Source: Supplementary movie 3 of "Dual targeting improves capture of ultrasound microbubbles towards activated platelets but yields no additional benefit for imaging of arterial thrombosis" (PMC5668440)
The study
The authors make gas-filled, lipid-shelled microbubbles carrying sialyl Lewis a (sLea, a selectin ligand), alone or together with an antibody against the activated GPIIb/IIIa receptor of platelets (anti-LIBS). They compare these with control bubbles in a flow chamber and in a mouse carotid thrombosis model.

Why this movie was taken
It belongs to the flow chamber tests. Human platelets activated with ADP lie on a fibrinogen-coated dish, and bubbles in buffer are pumped across, with the chamber inverted because bubbles float. The view is one greyscale light microscopy panel, with no fluorescent marker. The movie has no detailed caption or label; from the file order it is probably the dual-ligand bubbles (sLea plus anti-LIBS), but this is not certain. The matching still images were taken at 15 dynes/cm2. The stated camera field is 420 × 350 µm; there is no scale bar or clock, and frame interval and flow direction are not given. The paper does not identify the curved dark shape at lower right.

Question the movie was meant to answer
How do these microbubbles behave at the platelet-covered surface under flow?

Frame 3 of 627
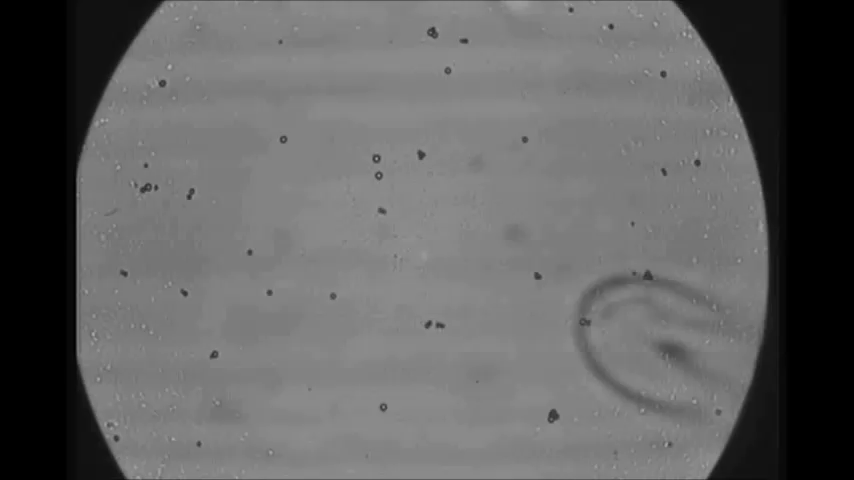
The system is a stripped-down thrombus surface: human platelets spread on fibrinogen, with targeted gas bubbles carried past them. ADP acts through the platelets' P2Y receptors, switching GPIIb/IIIa into its active, fibrinogen-binding shape; ligand binding exposes the LIBS sites recognised by the antibody. Activated platelets also release alpha granules, which place P-selectin on their surface. From other work, selectin bonds form and break quickly, so sLea should catch passing bubbles and let them slow or roll, while the antibody should form longer-lived bonds that hold them. This copies how leukocytes are captured and then arrested. The test is whether those bonds can form and last against drag, probably near 15 dynes/cm2 here. Buoyancy presses the bubbles against the inverted platelet layer.

Several dozen bubbles already lie in or near the platelet plane, their gas cores making sharp dark dots and rings, roughly 3–5 µm across by the stated field size. Many are single, but others sit in pairs or small clusters, which either arrived joined or gathered at one site. The small pale flecks, clearest toward the rim, are probably platelets. One frame cannot separate bound bubbles from drifting ones; staying in place under flow would show adhesion.

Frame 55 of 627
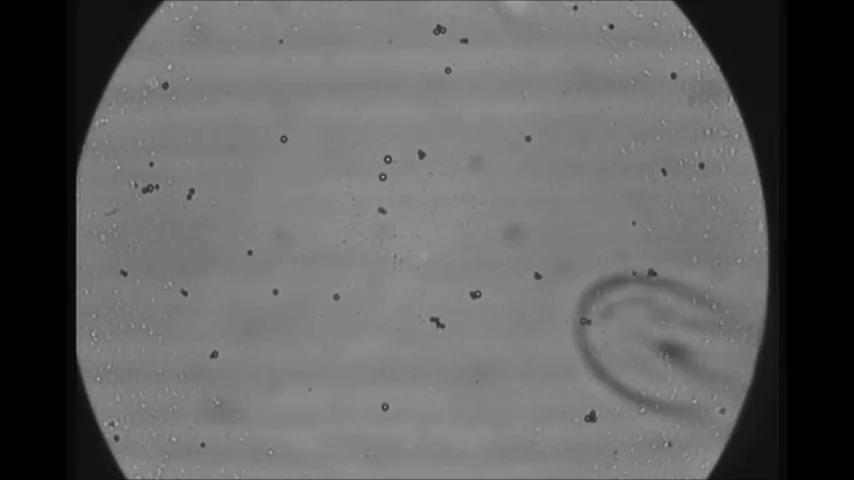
The platelet surface is both holding bubbles firmly and letting others creep, the two behaviours expected of long-lived and short-lived bonds. Many singles and pairs have not moved, so most of these are probably anchored. Others advance in one shared direction, toward the curved shape's side, which must be downstream. Some gain only a few micrometres, while a cluster upstream of the curved shape gains about 20 µm.

That cluster changes orientation as it advances, suggesting that it tumbles, with bonds breaking at the rear as new ones form in front. A newcomer cluster appears mid-field early in the interval, pauses, then rolls over and creeps about 7 µm before almost stopping: capture from flow, a slip, then strong braking. Just below it, one pair creeps into a stationary pair, stops there and pivots against it, so a held bubble can obstruct the next.

Uneven bond number or platelet cover could explain the mixture. Without control bubbles, nonspecific sticking remains possible, and the movie cannot assign either behaviour to one ligand.

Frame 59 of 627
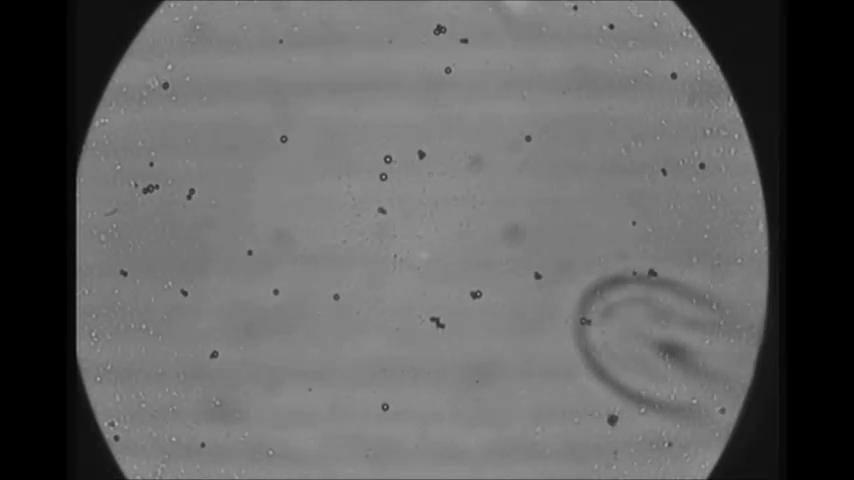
The surface gives way at one site while holding almost everywhere else. A cluster of at least three bubbles, just below the curved shape, rests in place at first, then shifts about 13 µm downstream within a few frames and lands in a more compact, darker form. Assuming it is the same cluster, it probably tumbled, so that its bubbles now overlap along the line of sight. The pause followed by a jump looks like stick-slip: drag loads a few bonds until they fail, the cluster rolls over, and fresh ligand on other bubbles meets platelet receptors farther on. Whether it has been recaptured or is still moving cannot be told yet.

Size probably matters, because a cluster reaches farther into faster fluid and feels more pull and torque. It is not the whole story, though: other clusters, including the elongated one mid-field, hold as firmly as most singles. Local bond number or platelet cover probably decides which ones slip.

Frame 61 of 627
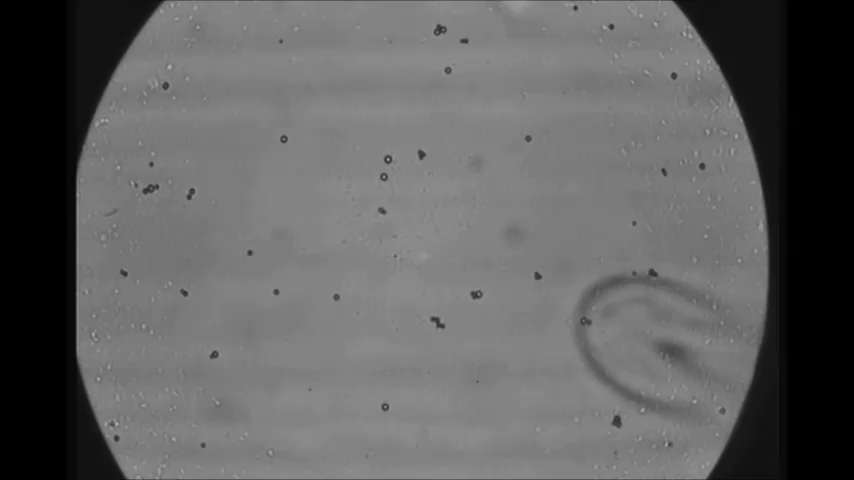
The platelet surface is braking the slipped cluster, so the earlier jump now looks more like a tumble between attachment sites than a release. The cluster below the curved shape moves only about 2 µm farther downstream, less than one bubble diameter, almost all of it in the first frame, and then stays put. As it moves, its compact round outline opens into a broader triangle, so its bubbles probably settled around a newly held one, with drag swinging the rest until other bubbles also touched platelets.

If the shear is near 15 dynes/cm2, an unbound cluster at the wall should be swept on much faster, so bonds are the likely brake. New selectin–sLea bonds could do this, with antibody bonds adding strength if present, but nonspecific sticking is not excluded. So short a pause cannot show firm arrest.

The other bubbles, including the elongated cluster mid-field, hold their places, so the slip remains local.

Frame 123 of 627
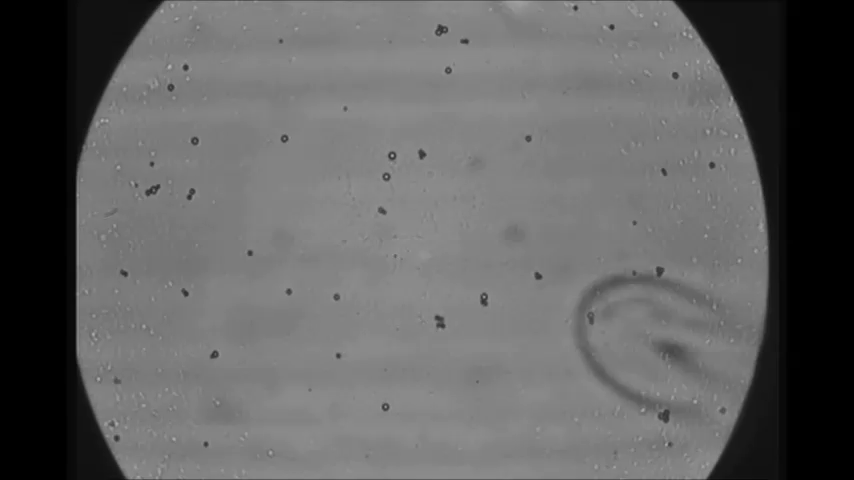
The platelet layer gains bubbles faster than it loses them, while many captured ones keep creeping. At least four newcomers settle in the upstream half, and no conspicuous bubble detaches. Two newcomers creep about 5 µm afterwards, fitting capture into slow rolling on short-lived, selectin-like bonds.

The cluster below the curved shape was not arrested: it advances about 27 µm, mostly in small steps with one quicker slip of about 10 µm. An established single bubble in the upstream half also creeps steadily, about 7 µm, so clustering is not required. Each adhesion is probably a turnover of few bonds, sometimes outpaced by drag.

Two pairs, one mid-field and one at the curved shape's upstream edge, swing from along the flow to across it as the rear bubble comes alongside its partner. The rear attachments probably failed first while the front bubble served as pivot. Many other bubbles stay put, so bond number or strength still seems uneven; nonspecific sticking remains possible.

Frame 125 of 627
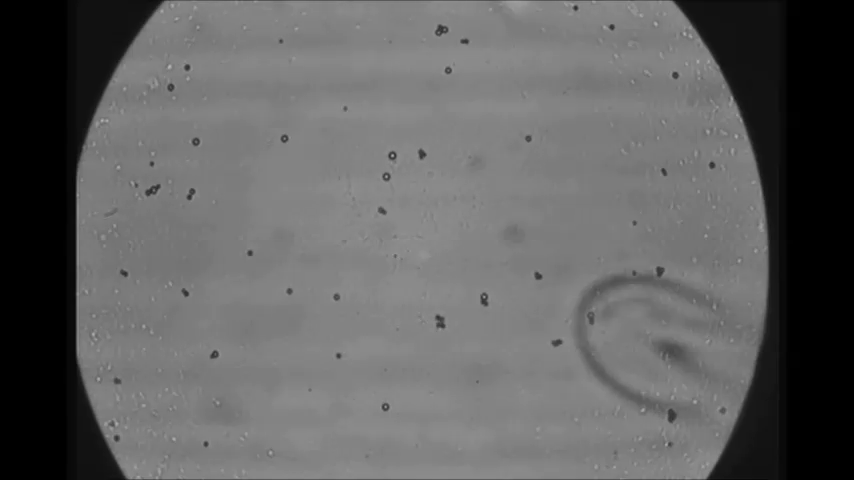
The platelet surface catches a cluster from the flow almost instantly, while another bound cluster slips again. The newcomer, at least two or three bubbles, is absent just upstream of the curved shape, then appears there within one frame and holds its position in the next. No established cluster has left its place, so it was probably carried in already joined. An unbound cluster should have kept drifting, so a few fast-forming bonds, such as selectin–sLea, are the likely brake. Its long axis lies roughly along the flow, as expected if drag swings it behind its attachment point. One still frame cannot distinguish firm arrest from a pause, or exclude nonspecific sticking.

The cluster below the curved shape advances about 4 µm downstream, roughly one bubble diameter, folding from an open trio into a compact form before stopping. This again fits a tumble, in which rear bonds fail and another bubble lands ahead. Most other bubbles hold; a few upstream singles shift by 1 µm at most.

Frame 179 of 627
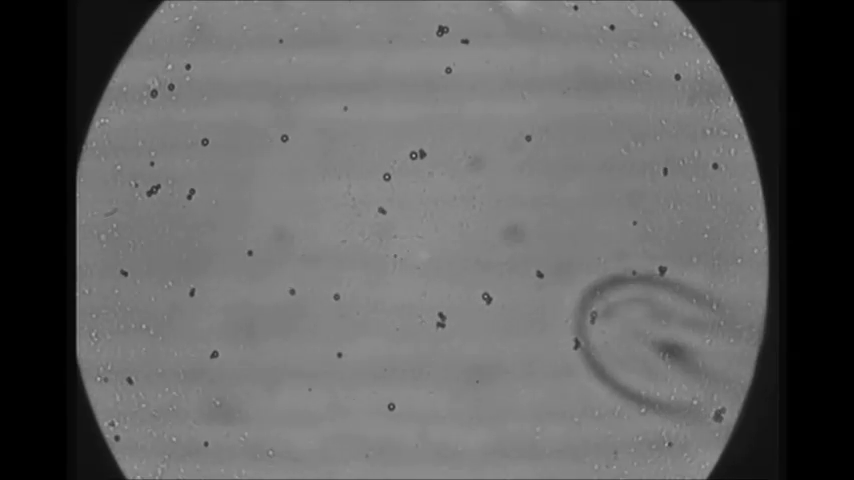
The platelet surface goes on braking bubbles rather than arresting them all. Two similar singles mid-field show this: one creeps about 12 µm downstream, with only a brief slowing midway, and ends almost touching a held cluster, while its close neighbour stays put. Size alone therefore cannot explain who rolls; bond number or local receptor density probably does. The newly caught cluster upstream of the curved shape was only pausing: it creeps about 11 µm, swings from along the flow to across it, then slows, probably as more bubbles contact platelets.

The cluster below the curved shape tumbles another 27 µm or so and slows on meeting a bubble already held there. That contact may simply block it, as the earlier pair was blocked, so a bound bubble can help collect others without new platelet bonds. Another single, low in mid-field, holds, slips about 3 µm, then holds again, like a few bonds failing and re-forming. At least two newcomers settle far upstream and creep 2–3 µm. Most others hold, and nonspecific sticking remains possible.

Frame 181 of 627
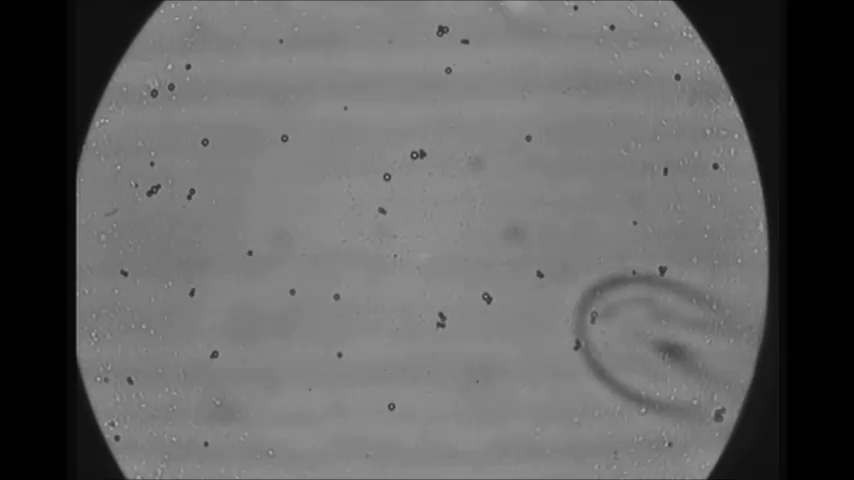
The platelet surface holds essentially every bubble over these two frames: none is captured or lost, and no cluster tumbles. The upstream singles, pairs and elongated cluster keep both their places and their orientations, so their attachments withstand the drag for at least this long.

This does not show that the creeping bubbles have arrested. The mid-field single that had been rolling averaged only about 0.2 µm per frame, so steady creep would now carry it less than half a micrometre, close to what can be resolved. It still lies almost against the held cluster, and any advance is no larger than that. The pause does rule out slips like the earlier jumps of several micrometres, which fits such slips being occasional failures of a few bonds between longer holds. Nonspecific sticking would look the same over so short a time.

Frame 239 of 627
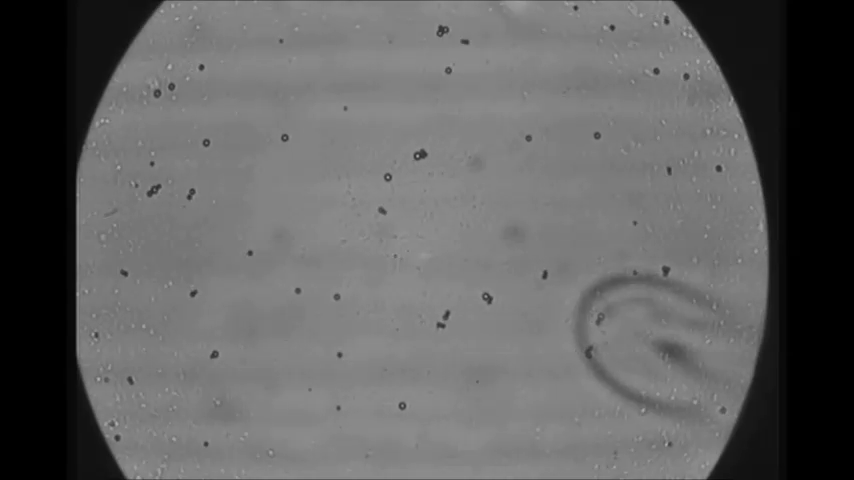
The platelet surface keeps recruiting bubbles, but one captured cluster has now gone. At least five newcomers settle, three of them in the downstream half, so upstream bubbles have not used up the available binding sites. All three of these creep after capture, by roughly 2–7 µm.

The repeatedly tumbling cluster lingers beside the single it had met below the curved shape, swings past it, then disappears past the field's edge. The single stays behind, so the contact only delayed the cluster, weakening my idea that it helps collect bubbles; the single's platelet bonds are probably stronger than the bubble-to-bubble contact. Whether the cluster detached or rolled on is unseen.

In contrast, the mid-field rolling single advances only about 2 µm, now touching its held cluster, so obstruction still works there. A far-upstream single creeps about 8 µm and the low mid-field single about 6 µm, while the cluster at the curved shape's leading edge pivots and gains roughly 8 µm. Many others hold, so adhesion remains uneven, and nonspecific sticking is still possible.

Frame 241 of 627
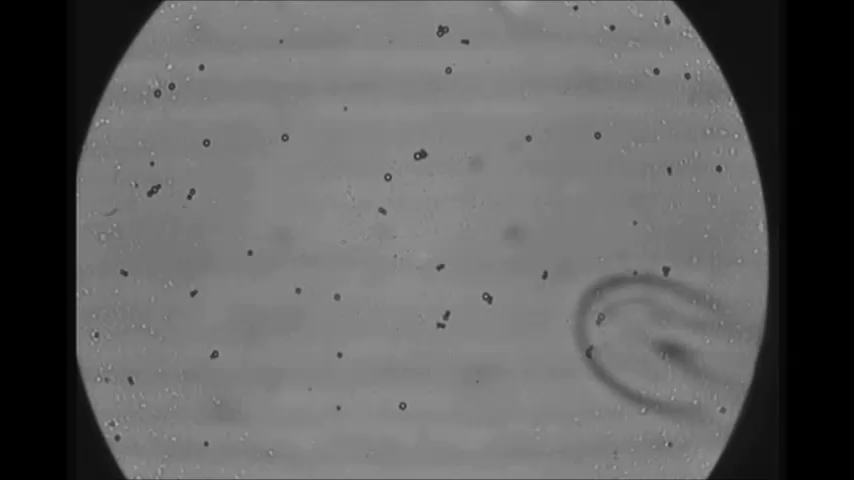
The platelet surface catches another small cluster straight from the flow, again within one frame. The newcomer, apparently two or three bubbles, is absent from mid-field at first, then appears upstream of the held ring-shaped bubble and its partner, and keeps its place and orientation into the next frame. No held bubble has left its position to supply it, so its members probably arrived already joined.

Its nearest held neighbours lie nearly 30 µm away, so no visible bound bubble obstructed it; attachment to the surface itself is the likely brake. Fast selectin–sLea bonds could do this, with buoyancy helping by keeping bubbles against the platelets. The earlier cluster caught this abruptly later crept, so this stop is not yet arrest, and nonspecific sticking remains possible.

Nearly all the others hold; a downstream single near the rim shifts by only about 1 µm. No established bubble visibly detaches or tumbles.

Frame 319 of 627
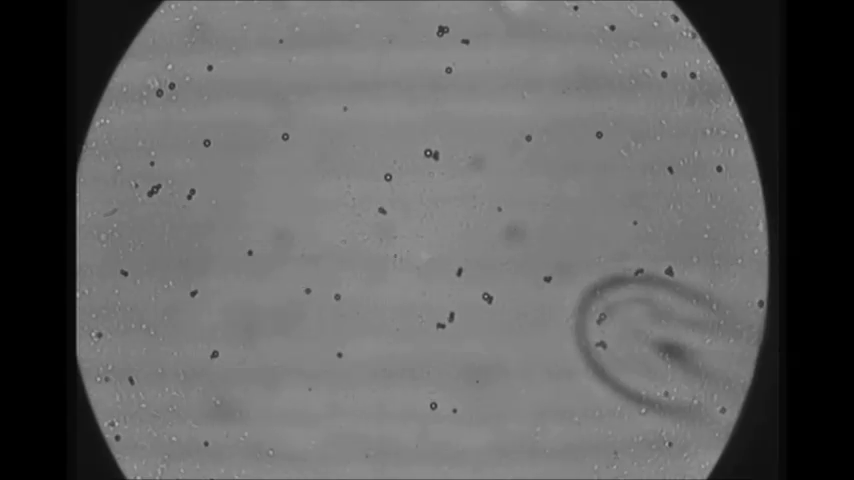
The platelet surface keeps trading short holds for creep, and two encounters show how bubbles affect one another. The mid-field cluster blocking the rolling single shifts first and swings across the flow; the single then advances roughly 4 µm behind it and slows. This supports obstruction, and shows the "held" cluster was only paused.

Near the top of the curved shape, material from the flow lodges against a previously lone bubble late in the interval, probably because a bound bubble can snag passing ones.

The cluster caught just before this interval creeps about 11 µm, with one faster step, and turns from along to across the flow, so its capture was not arrest. A low mid-field ring-shaped single covers about 18 µm, slowing late, probably as bonds accumulate. A smaller single upstream of it vanishes, and a similar one appears ahead of it about 65 µm downstream; this may be detachment and recapture, or a newcomer.

At least two other newcomers settle, while many bubbles hold. Nonspecific sticking remains possible.

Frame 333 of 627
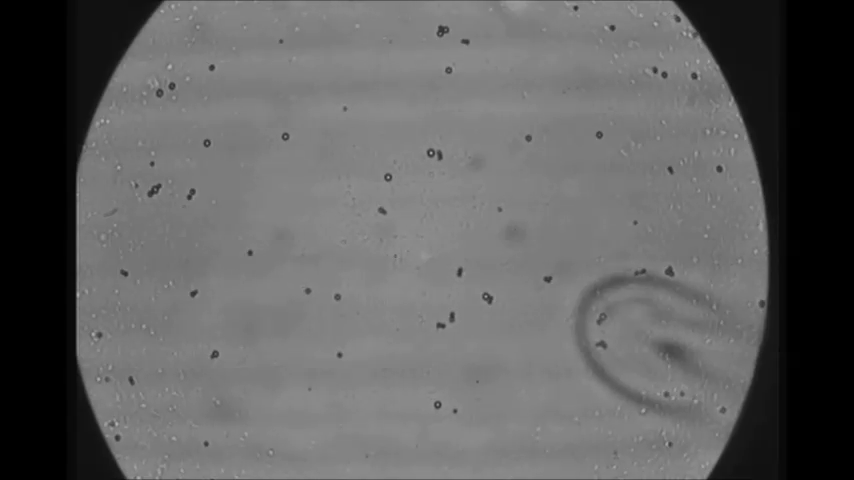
The platelet surface separates obstruction from bond-limited rolling at the mid-field cluster. The cluster slips about 2 µm early in the interval and then holds, opening a small gap. The ring-shaped single behind it does not jump into this space. It creeps about 2 µm over the following frames until it has nearly closed the gap. Contact can therefore block this bubble, but its own pace is probably set by its turnover of platelet bonds, and the cluster's step looks like a few bonds failing before others take over.

Capture continues downstream. A small newcomer, perhaps a pair, appears near the upper rim and creeps about 2 µm toward a held single, while another settles within the curved shape beside an existing bubble. The low mid-field ring still creeps, by only about 2 µm. Most others hold, and no established bubble is clearly lost. These movements cannot identify which ligand acts or exclude nonspecific sticking.

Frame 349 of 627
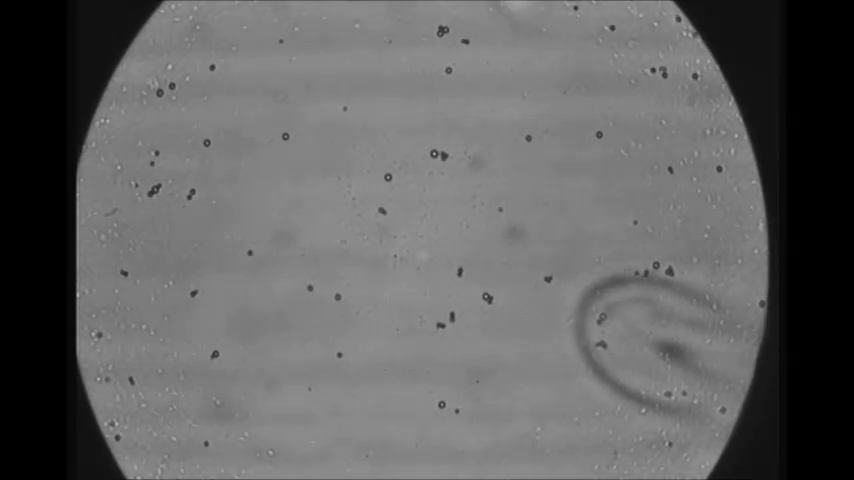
The platelet surface catches new bubbles, and bound bubbles delay others without securing them. A ring-shaped newcomer appears beside the small group at the top of the curved shape, stays against it briefly, then passes it and creeps about 5 µm toward the triangular cluster. The group's downstream part shifts about 2 µm and swings across the flow, leaving its upstream bubble in place, so their mutual contact was probably weaker than that bubble's platelet bonds.

Near the upper rim, the creeping newcomer reaches the held single and pivots beside it. Another bubble then settles just upstream, almost where the first began; it is a second capture, not a bubble that never moved.

In mid-field, the rolling ring creeps about 2 µm into contact before its blocking cluster slips about 3 µm and becomes compact. The ring's added load may have helped break bonds, though chance failure would look alike. The low ring creeps about 2 µm, and a single settles far upstream. Most others hold; nonspecific sticking remains possible.

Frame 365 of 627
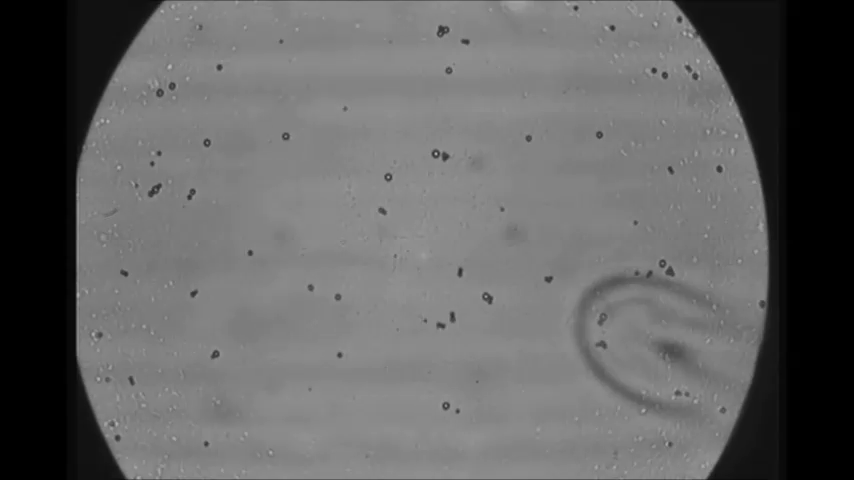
The platelet surface retards bubbles mainly through repeated release and re-braking, and contact with a held neighbour again proves only a delay. The elongated newcomer near the upper rim, probably a pair, comes off the held single it was pivoting against and jumps about 11 µm within three frames. It then slows sharply, swings across the flow and creeps about 4 µm to touch the next held single. It braked before that contact, so its own new surface bonds probably slowed it. Both bubbles it left behind stay fixed, so their bonds survived its departure.

Inside the curved shape's lower part, a bubble holds, slips about 4 µm in three frames, then nearly meets its neighbour: stick-slip again. In contrast, the ring at the shape's top edge creeps steadily, about 4 µm, passing alongside the immobile triangular cluster, and an upper upstream single does likewise. Late on, two small bubbles settle, one far upstream and one just behind a mid-field cluster. Most others hold; nonspecific sticking remains possible.

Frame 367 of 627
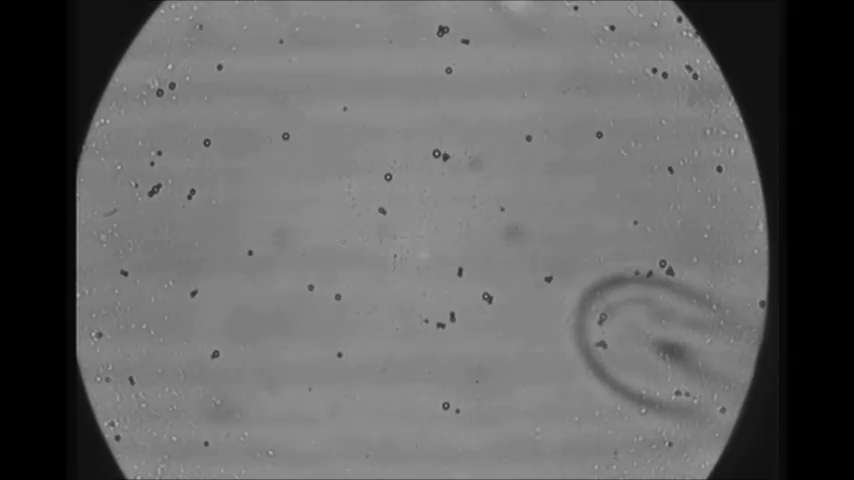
The platelet surface holds essentially every bubble over these two frames, with no visible capture, loss or tumble. The elongated pair that had jumped near the upper rim stays against the held single it last reached, so its new attachments, perhaps helped by that contact, withstand the drag for now. The low mid-field ring and the ring beside the triangular cluster also show no clear advance. Their earlier creep was slow enough that two frames would carry them only a fraction of a micrometre, so this is not evidence of arrest.

The clearest candidate for movement is the small bubble that had just settled behind a mid-field cluster. It may edge well under 1 µm downstream, close to what can be resolved. Either way, it was not swept off, so the surface is still braking it, probably through a few early bonds. Whether it will roll or anchor remains open, and nonspecific sticking would look the same.

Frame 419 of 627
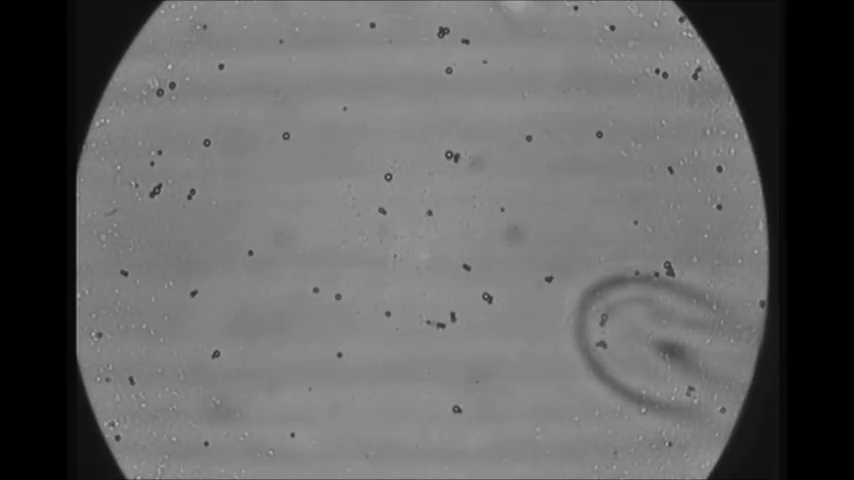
The platelet surface keeps capturing bubbles while turnover of weak attachments lets others creep. At least five newcomers settle; one low in mid-field creeps about 4 µm straight away. Low and upstream, another holds, then vanishes as a similar bubble appears about 22 µm ahead on the same line: either a slip with recapture or a separate capture.

The mid-field ring supports bond-limited rolling. Its blocking cluster creeps ahead, opening a gap, while the ring almost pauses and then closes it in a quicker step of about 3 µm. The low mid-field ring likewise holds, advances about 6 µm and slows on reaching a small bubble.

Near the upper rim, the elongated pair swings around the held single to its downstream side, so that contact acts as a pivot. The small bubble lately settled behind a mid-field cluster still holds. In the last frame only, a faint streak lies along the flow between them, probably a bubble passing too fast to be held. Most others stay put; nonspecific sticking remains possible.

